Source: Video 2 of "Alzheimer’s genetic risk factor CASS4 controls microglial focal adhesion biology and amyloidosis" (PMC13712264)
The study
The authors delete Cass4, which encodes a scaffold protein of the Cas family, in mice, either in the whole body or targeted to microglia, and examine amyloid pathology, behaviour and microglial biology.

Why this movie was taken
It is part of a live-imaging test of microglia near a small laser injury in the brain of anaesthetised mice. This is the microglia-targeted deletion (Ai6 Cass4 ΔMG: Ai6+/− Cass4 fl/fl Cx3cr1-ERT2Cre, tamoxifen chow for 2 weeks from weaning); Video 1 is the control with intact Cass4. The Ai6 fluorescent reporter (green) labels microglia in which Cre has acted. Two-photon imaging through a cranial window, 100–200 µm below the surface of the somatosensory cortex; videos were made as maximum projections. Single panel. A white circle at the beginning marks the injury site. The printed clock runs from 0 to 40 minutes; the interval between images is not stated. Scale bar 20 µm.

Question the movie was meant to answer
What do microglia lacking Cass4, and their processes, do around a laser injury over 40 min?

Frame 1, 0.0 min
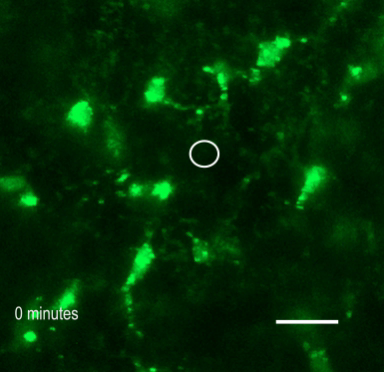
Microglia are the brain's resident immune cells, and here they sit in the living somatosensory cortex, each with its own territory that it normally surveys with thin, motile processes while the soma stays put. In other studies, cells damaged by a laser release ATP, which is converted partly to ADP. Microglial P2Y12 receptors sense this gradient, and within minutes actin-driven processes extend and converge to enclose the lesion, mostly without soma migration. Cas-family scaffolds link integrins and Src/FAK kinases to actin, so deleting Cass4 probes whether this directed outgrowth, or its guidance, depends on CASS4. Ai6 marks cells in which Cre has acted; it does not directly show loss of CASS4 protein.

At time zero the microglia have not visibly responded. The marked site, about 10 µm across, holds no labelled process, and the surrounding somata, the nearest roughly 18 µm from its centre, form no convergent ring of processes. Some cells carry a thick, tapering or beaded primary process, and one slender process passes about 13 µm from the site without turning into it. Few fine branches are visible, but dim reporter filling in thin processes could hide them, so sparse arbors cannot yet be attributed to Cass4 loss.

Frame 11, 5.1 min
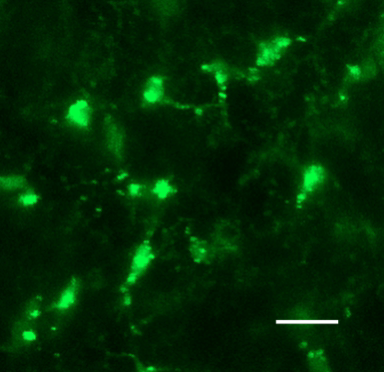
Five minutes in, the microglia have kept their somata in place and have not enclosed the injury, but one weak approach is visible. Below the slender descending branch above the injury, a faint fan of strands strengthens by about 3.6 min, and its nearest end rests on the margin of the marked site, about 3 µm from the centre. This could be local protrusion or cytoplasm filling fine branches already there, and it does not spread over the site. In the control movie label has spread to the centre of the site by about 4 min, so these cells look slow or poorly guided by comparison, though the two lesions may differ in strength.

The clearest remodelling is in the elongated cell below and to the left of the injury. Its beaded process, which points away from the site, loses signal along its middle stretch, mainly between about 1.5 and 2.6 min, leaving a stub near the soma and an isolated distal spot. That fits local thinning or partial retraction, though a small focal shift could also hide the segment. Strands on the injury's far side become slightly easier to see without forming an advancing front.

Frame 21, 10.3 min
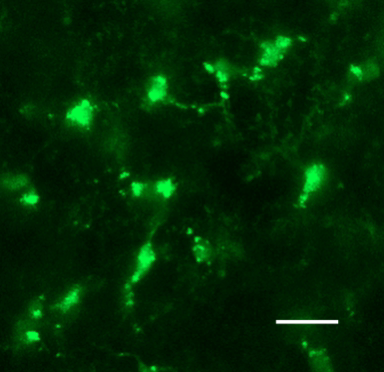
Ten minutes after injury, the microglia are still surveying or remodelling locally rather than enclosing the lesion. Their somata hold position and no labelled ring forms. The fan of strands below the slender descending branch brightens until about 8 to 9 min, and its end stays as a small spot on the margin of the marked site, never closer than about 2.6 µm to the centre. The approach therefore stalls at the edge. Branches on the far side are easier to trace toward their soma, but their injury-facing ends stay in nearly the same place.

The elongated cell below and to the left of the injury shows a thin apical process more distinctly by 10.3 min, reaching toward the neighbouring bright soma. This could be actin-driven extension or cytoplasm refilling an existing branch, but a slight focal change is equally plausible, because a blurred body elsewhere fades as fine branches sharpen. On its opposite side the gap in the beaded process stays open, yet the distal spot persists, as expected if the process is thinned or partly out of focus rather than withdrawn.

In other work, wild-type tips advance on damage at roughly 1.6 to 2.6 µm/min through a chronic window (PMC6513965), and in the control movie label covers most of the marked site by now. Its absence here fits impaired sensing, guidance or protrusion, but a weaker injury or dim fine tips could also explain it.

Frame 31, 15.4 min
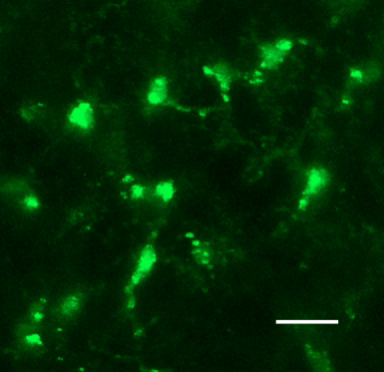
At about 15 minutes the microglia still have not enclosed the injury. Their somata keep their relative positions, and the small shared displacement of the field is tissue drift rather than migration. The clearest candidate response is in the far-side arbor. By 13.8 min its branches join into a more distinct, thicker-looking trunk reaching toward the nearest elongated soma, and they stay traceable at 15.4 min. Their injury-facing ends have gained little ground, so cytoplasm may be filling existing branches without productive tip advance. Faint strands also spread below the slender descending branch, along the edge of the unlabelled zone, which could be weak, local protrusion.

The elongated cell's apical process breaks into a short, beaded stub by 13.8 min, so the reach toward its neighbour was not sustained. Retraction is possible, but a nearby soma dims too, making a focal change likely. The persistent lack of convergence fits poor guidance or protrusion, without yet implicating CASS4.

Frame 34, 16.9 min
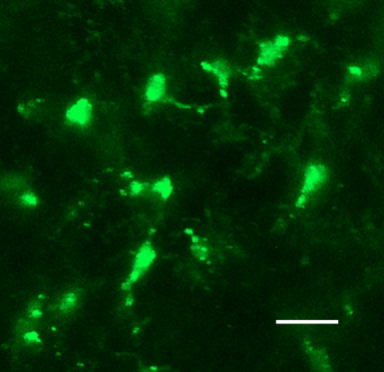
Over these 90 seconds the microglia still do not build a barrier around the injury, although the far-side arbor persists. Its trunk keeps about the same brightness, standing out less because the tissue around it becomes hazier, while the beaded branch that faces the injury becomes brighter. Once the shared tissue drift is allowed for, the beads along that branch stay in place and its end gains no clear ground. The branch is therefore probably filling with cytoplasm or coming into focus rather than starting committed outgrowth, and at 16.9 min much of the field brightens with it, which favours an optical contribution.

Below the slender descending branch, the strands thicken into a diffuse patch, but the spot that had rested on the margin of the marked site is weaker. The patch's edge stays about 4 µm from the centre, so more label here does not mean a closer approach. In wild-type microglia, sustained P2Y12 signalling keeps tips extending toward a lesion. Local filling without net gain would fit protrusions that are not stabilised or guided, but dim fine tips could still escape detection.

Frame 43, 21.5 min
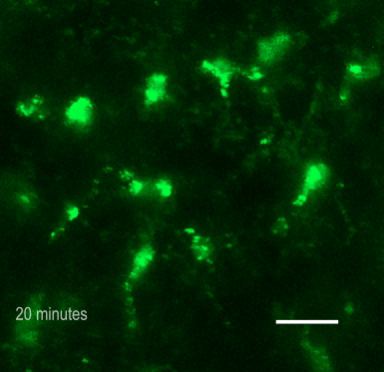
At the printed 20 minutes, the microglia still have not enclosed the injury: their somata stay put, and the strands above the site remain at its edge, about 4 µm from the centre. On the far side, the trunk holds, but the beaded branch facing the injury dims from about 18 to 20 min, so that arbor loses ground in label instead of gaining it. A compact bright body sharpens at the same time on this arbor, about 19 µm from the site.

In the elongated cell below the injury, the process pointing away fills into a nearly continuous beaded strand that joins the distal spot and persists. This argues against the retraction I suggested at 5.1 min and fits cytoplasm redistributing along an existing process, or more of it coming into focus. The slender process passing above the site dims along its distal half before vanishing in the final step. The early fading could be thinning or withdrawal, but the disappearance is not secure evidence: in that step some somata abruptly blur, as expected from a focal-depth shift, and a small cell to the left had sharpened one image earlier. In the control movie, granular and bulbous label has built up on the site by this time. A problem with guidance or stabilisation in these cells remains possible.

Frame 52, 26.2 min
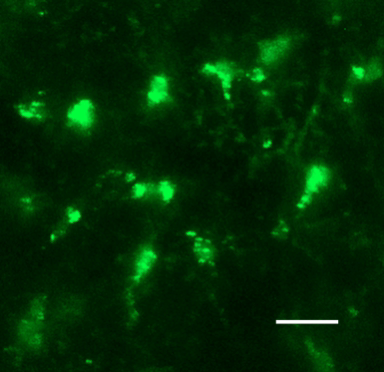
Between about 21.5 and 26 minutes the microglia still do not enclose the injury. Their somata keep their relative positions, and the processes that become clearer are not building a front toward the damage. The bright cell bordering the unlabelled zone shows this best: scattered beads beside it join into a beaded arc by 23.6 min and remain so at 26.2 min, but the arc curves away from the lesion. Its path was already partly marked at 21.5 min, so reporter is probably filling an existing branch, or the branch is coming into focus, rather than growing from new.

On the far side, the arbor's trunk is again traceable as a straight, thin process running past the elongated soma, while its injury-facing ends gain no clear ground. Strands beneath the slender descending branch become patchier and easier to see, and by 26.2 min one faint end lies just inside the margin of the marked site, about 3 µm from its centre, without spreading over it. In the control movie label is still accumulating on the site at this time, so fading damage signals are a less attractive explanation, provided the lesions were alike. Those signals may be failing to bias protrusion; dim tips could also escape detection.

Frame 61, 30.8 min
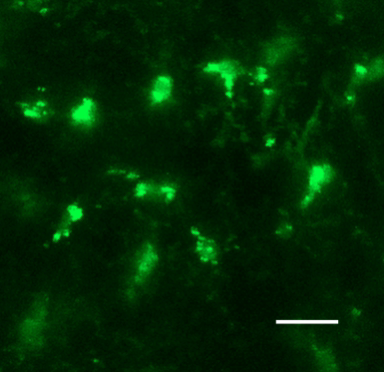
At about half an hour the microglia still leave the injury unenclosed, and somata hold position apart from shared drift, but the strands above the site make their closest approach. Between about 26.7 and 28.2 min a small bright strand end lies inside the margin of the marked site, about 2 µm from its centre, and it has slipped back slightly by 30.8 min. It covers only a small part of the edge and recruits no neighbours. It could be a real probing tip that is not sustained, or an existing branch brought into focus, because other strands of the fan brighten with it.

From 28.7 min a faint, broken thread links the slender descending branch's tip to these strands, and a dim tail extends below a neighbouring bright spot. The thread suggests that at least some of the strands are that branch's existing distal twigs. The far-side trunk likewise brightens without tip gain.

The elongated cell's outward strand fades by 27.7 min, but its soma and another upper soma dim as well, so changing depth is likelier than retraction. The bordering cell's beaded arc also shortens into a straighter segment. These processes lack sustained directional outgrowth, whereas label on the control's site is near its maximum by now.

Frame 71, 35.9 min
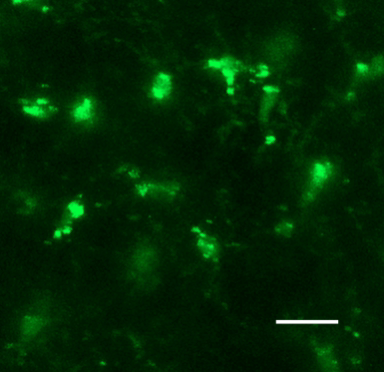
Nearing 36 minutes, the microglia still have not enclosed the injury. Their somata hold position, and the strands beneath the slender descending branch thin and lose their hold on the site's margin: their nearest clear end goes from about 3 µm to 4 or 5 µm from the centre. The brief approach therefore leaves nothing lasting.

The strongest local gain is above the site, where the dim tail below a bright spot broadens and fills into a solid taper by about 33 min and goes on brightening, its lower end stopping short of the next bright spot. A dim body between bright clumps is how several somata here look, so the taper is probably a cell body or thick process coming into the imaged depth rather than a process growing toward the injury. Depth is clearly changing: the elongated cell, the bright cell bordering the unlabelled zone and the nearest far-side soma all fade or blur over the same minutes.

The same drift probably explains why the far-side trunk shortens from 31.8 min and is barely traceable by 34.9 min, and why the bordering cell's beaded segment contracts to a short cluster, though retraction could contribute. Absence of label at the site is weaker evidence now, because the plane that was injured may no longer be in view.

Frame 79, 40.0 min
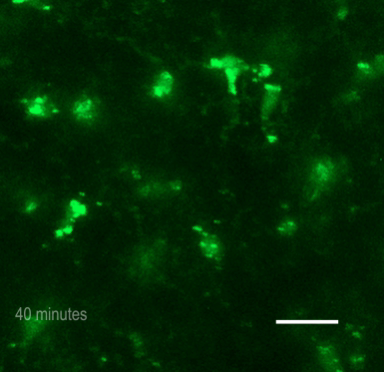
At the 40-minute endpoint the microglia have still not enclosed the injury: label reaches no closer than the site's margin, and somata move only with shared drift. Above the site, the descending branch's detached-looking end bead joins its shaft by 36.4 min without the tip gaining clear ground. A broken, beaded thread then reconnects it to the strands beneath from 37.9 min, is clearest at 39.5 min and dims by 40. This strengthens the idea that those strands are its existing distal branches, intermittently filled or in focus. The neighbouring taper also becomes faintly linked to its bright spot, suggesting one continuous structure.

The far-side soma and the cell bordering the unlabelled zone blur further while a small cell at the left sharpens, so depth is still changing. Overall, these microglia keep their processes and briefly touch the site's edge but show no sustained, directed outgrowth. In the control movie, which starts with an equally dark site, a dense mass of granular and bulbous label still covers the injury at 40 min. The contrast fits faulty sensing, guidance or protrusion without Cass4. A weaker lesion, changing depth or undetected fine tips remain possible in this single field.

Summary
Microglia hold separate territories and survey them with motile processes. In other studies, ATP and ADP from damaged cells act on P2Y12, and actin-driven processes converge on a lesion within minutes while somata stay put. Cas-family scaffolds link integrin and Src/FAK signalling to migration (PMC4278314), so CASS4 could plausibly support that outgrowth.

At 0 min the marked site holds no clear labelled process. From about 3.6 min a faint fan of strands above the site rests on its margin, about 3 µm from the centre, and stalls there. By 10 min the somata have not moved relative to each other and no ring has formed. From 10 to 20 min the fan thickens, and the far-side arbor brightens before its injury-facing branch fades, with no tip advance. At about 27 to 28 min one strand end comes to about 2 µm from the centre, then is lost from the margin by about 33 min. A solid taper that appears above the site is probably a cell body or thick process entering focus. At 40 min the injury is still not enclosed. Focus creeps from about 9 min and jumps near 21 min, and it probably explains much of the later fading and appearance of cells.

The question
Around the injury, these microglia keep their somata in place, reshape or refill processes locally and briefly touch the site's edge, but they show no sustained, directed outgrowth and do not enclose the site over 40 min. The control movie starts equally dark at the site. There, label moves inward and reaches the centre by about 4 min, covers most of the site by 10 min and becomes a dense granular mass by 20 to 30 min. The contrast at 5 to 15 min is the most reliable, because it precedes the large focus change. It fits a requirement for Cass4 in convergence. It does not by itself prove cause: each movie is one field, lesion strength is not reported, display settings seem to differ, Ai6 reports Cre action rather than loss of the protein, and dim tips could be missed. A delayed response is also possible: mice lacking P2Y12 converge poorly by 30 min but have largely caught up by 62 min (PMC7769883).

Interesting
First, the reporter is concentrated in somata and coarse beads, with little in fine branches, and the control shows similar clumps, so this is not specific to the deletion. It could reflect uneven filling by the Ai6 protein, bead-like swellings or the autofluorescent lysosomal granules known in microglia (PMC10624656). I am confident of the pattern but not its cause. Membrane-targeted reporter, IBA1 staining and spectral imaging of Cre-negative mice would separate these.

Second, a slender process from one soma seems to meet its neighbour's descending branch from the first image; its distal half fades from about 18 to 21 min, before it vanishes in the focus jump. It could be a contact between territories that is lost, or a projection overlap. Confidence is low, and unprojected stacks with two-colour sparse labelling would test it.

Third, no bright scar marks the site at the start, but the control lacks one too, so this does not show a weak lesion. From about 4 min, however, the control gains a smooth haze about 12 µm in radius, brighter toward its rim at 5 min, that never appears here. Fine tips moving inward would explain the rim, but injury autofluorescence could contribute, and then the lesion here would have been weaker. Propidium iodide and an ATP sensor would confirm damage and signal release, and an ATP-filled pipette would test whether the processes can respond.

